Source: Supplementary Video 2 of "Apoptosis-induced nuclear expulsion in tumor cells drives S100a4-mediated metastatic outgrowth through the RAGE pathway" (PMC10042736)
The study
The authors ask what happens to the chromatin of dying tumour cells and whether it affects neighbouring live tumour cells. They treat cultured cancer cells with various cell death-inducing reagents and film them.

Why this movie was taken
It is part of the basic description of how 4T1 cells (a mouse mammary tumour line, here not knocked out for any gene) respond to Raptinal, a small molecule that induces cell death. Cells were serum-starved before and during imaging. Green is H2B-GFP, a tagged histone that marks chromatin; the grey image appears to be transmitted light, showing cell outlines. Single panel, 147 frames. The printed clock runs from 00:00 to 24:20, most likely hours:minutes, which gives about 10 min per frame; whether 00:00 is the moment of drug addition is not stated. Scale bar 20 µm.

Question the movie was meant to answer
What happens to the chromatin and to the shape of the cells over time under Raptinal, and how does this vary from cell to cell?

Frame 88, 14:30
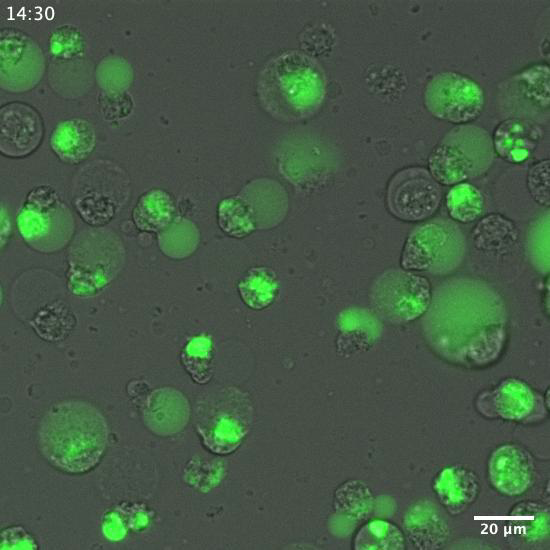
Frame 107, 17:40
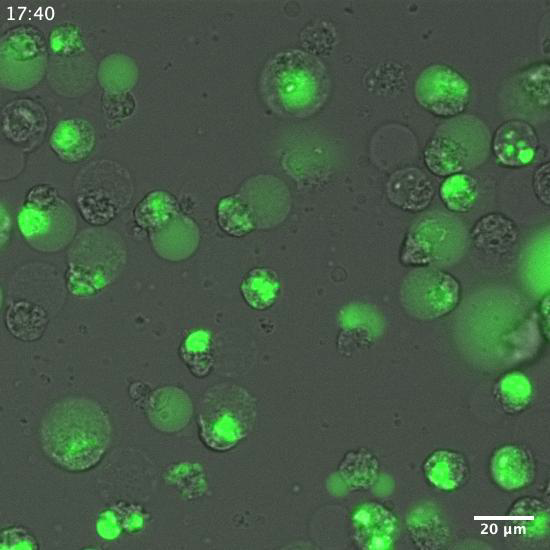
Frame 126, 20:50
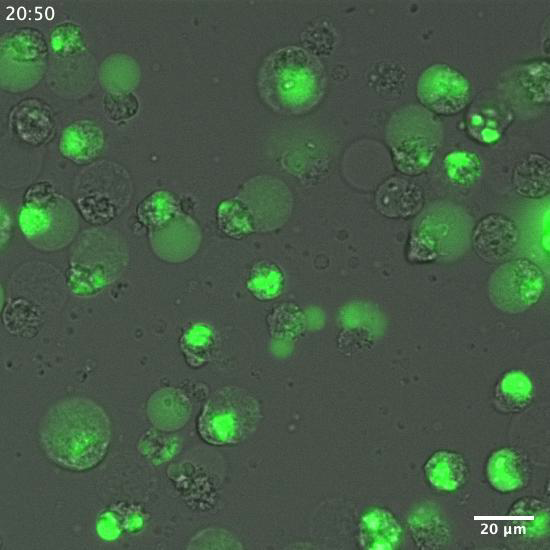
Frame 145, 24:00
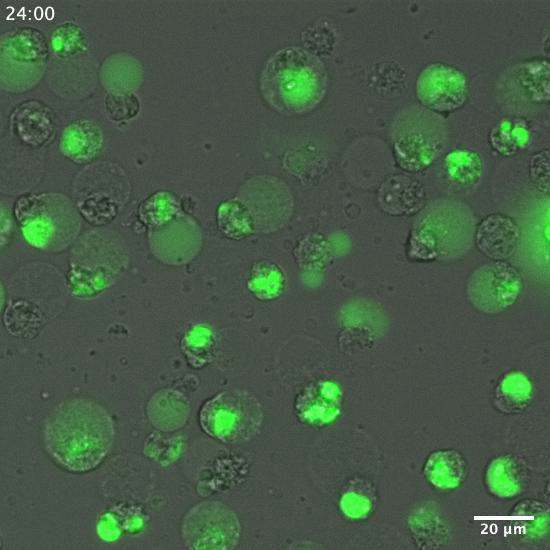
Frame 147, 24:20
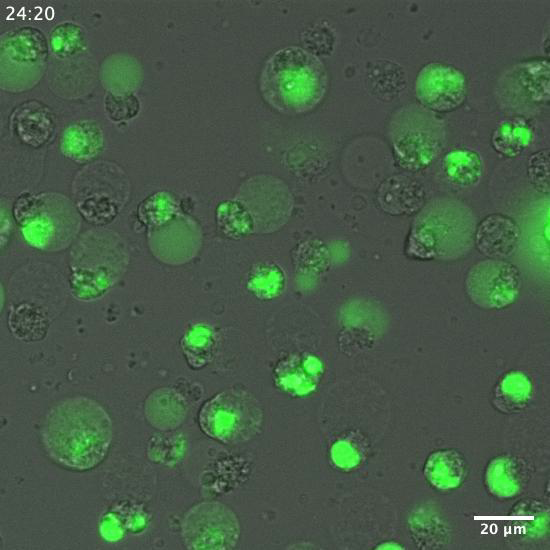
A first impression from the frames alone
Some bubbles stay almost empty for hours beside bright, compact chromatin. Frames: one cell forms a bubble at about 17:10 and still has bright lobes beside a nearly H2B-GFP-free bubble about seven hours later. Another carries an almost invisible bubble of about 25 µm along as it drifts. Other cells in the same dish fill similar bubbles within an hour or a few. Inference: an open membrane and a large empty space are not enough to release chromatin. These cells may lack a decompaction activity, may have lost it by lysing late, or may have chromatin locked by cross-linking. They would act as an internal comparison for the chromatin-releasing cells. Such bubbles have very low contrast, so they are probably undercounted.

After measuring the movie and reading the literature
Some dying cells swell but keep chromatin packed
After a cell-death drug, most of the swollen tumour cells measured here leak tagged histone into a membrane bubble, but in 6 of 17 the bubble stayed empty or nearly empty beside packed chromatin, in one cell for about 20 hours, and the cause is not known.

Two tests that the causal claim needs could not be run: no Padi4, calcium, CitH3 or lamin readout exists for these cells, and I made no exhaustive blinded count of every labelled bubble. The cause is therefore untested.

What is seen is sound. Many 4T1 cells dying under Raptinal blow out a clear bubble that turns green with H2B-GFP. Of 17 labelled cells measured, 11 had filled or dim bubbles and 6 empty or nearly empty ones. The many-lobed cell lyses at frames 103-104 and its bubble stays within background scatter to frame 147, about 7 h, while travelling with the cell. The drifting cell is also empty but filmed for only four frames. A cell at lower left lyses at about 04:20 and keeps bright chromatin beside an empty bubble for about 20 h. Three more are empty or hold a trace while followed; two of these exceed the null at some frames.

Filling is not simply slow. In 5 of 5 cells inspected closely the bubble is visible half an hour to 70 minutes before green appears. These cells were selected, and others were already green when first measured.

Lysis time matters more than I first wrote. Of the cells I could place in time, 1 of 13 early bubbles stayed empty against 4 of 4 starting at frame 72 or later. The first reader's idea that late cells lose the activity thus has support, though the count is after the fact, one filled cell near frame 72 is borderline, and the early cell shows that lateness is not the only route.

In the Padi4-knockout movie all 27 readings on pale bubbles are empty. They include repeats, I picked them as pale, and two green objects there were not resolved, so this shows resemblance and not that every knockout bubble is empty. Navitoclax-treated wild-type cells show filled bubbles and at least one unfilled, by eye. Three further movies could not be scored.

The best reading is that ballooning and histone release are separable, with release failing in some cells. Low Padi4, loss with time, an intact nuclear envelope or a sealed bubble all remain possible, and the green may be free histone. The paper already says that knockout cells lyse without expelling and that 10-30% of wild-type cells do not expel, and plots flat wild-type traces. I did not open Fig. 2. What seems new is small: single wild-type cells with a visible empty bubble, and the lag. In neutrophils, swelling chromatin is reported to break the membrane; in these five cells the bubble came first.

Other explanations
1. Release ability falls with time (late lysis). For: 4 of 4 bubbles starting at frame 72 or later stay empty, 1 of 13 earlier ones. Against: E lyses at about 04:20 and stays empty about 20 h, so it cannot be the only cause; one borderline filled cell at about frame 72. Post hoc, non-exhaustive. About 0.35 as a contributor, 0.1 as the only cause. Overlaps with the best explanation.

2. One common filling rate, empty bubbles merely young. Against: lags of 0.5-1.2 h in 5 of 5 selected cells versus 7 h (A) and 20 h (E). About 0.05 for A and E; open for B and D1.

3. Bubble belongs to another, unlabelled cell. Unlabelled cells make identical empty bubbles (about 0). Against: A and B carry theirs as they move, E's grows from its own blebs. About 0.05.

4. Sealed bubble, or intact nuclear envelope or lamina, whatever the Padi4 level. No test possible here. About 0.35; overlaps with the best explanation.

5. Bubble filled and then leaked between frames. Against: A and E sampled from onset never rise and the chromatin stays bright. About 0.03.

6. Dim green hidden by 8-bit compressed display. Dim bubbles at 10-20 are seen, but traces of 2-7 (A, D1, D2) cannot be told from halo. About 0.1 for a trace, below 0.03 for real filling.

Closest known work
Nearest: PMC10042736 (source, opened): knockout lysis without expulsion, and a non-expelling wild-type fraction. Left as new: individual wild-type cells with a visible empty bubble, and the lag in 5 selected cells.

PMC6138659, Neubert 2018 (opened in passages): in neutrophils chromatin swells and then ruptures the membrane; in the 5 cells here the bubble comes first. Different cells and stimulus.

PMC6817590, Gößwein 2019 (opened in passages): PAD4 relies on calpain for lamina breakdown and decondensation in neutrophils; a candidate for the failed step, untested here.

PMC12317086, Gray 2025 (opened in passages): same group, proteomics; nothing on single-cell failure in the passages read.

PMC5216131 and PMC8720079 (not opened, abstracts): GSDME and progression of apoptosis to secondary necrosis.

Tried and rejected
Halo from bright nuclei as false filling: ring readings 2.5 or less round an unlysed cell. Clipped background: no. Bubble ownership: tracked through cell movements. Late lysis as the ONLY cause: rejected by E, but the time trend runs in its favour. One common rate: rejected for A and E. Not run: exhaustive, blinded scoring of every labelled bubble by onset; scoring of the green objects in the knockout movie; counts in the navitoclax movie.

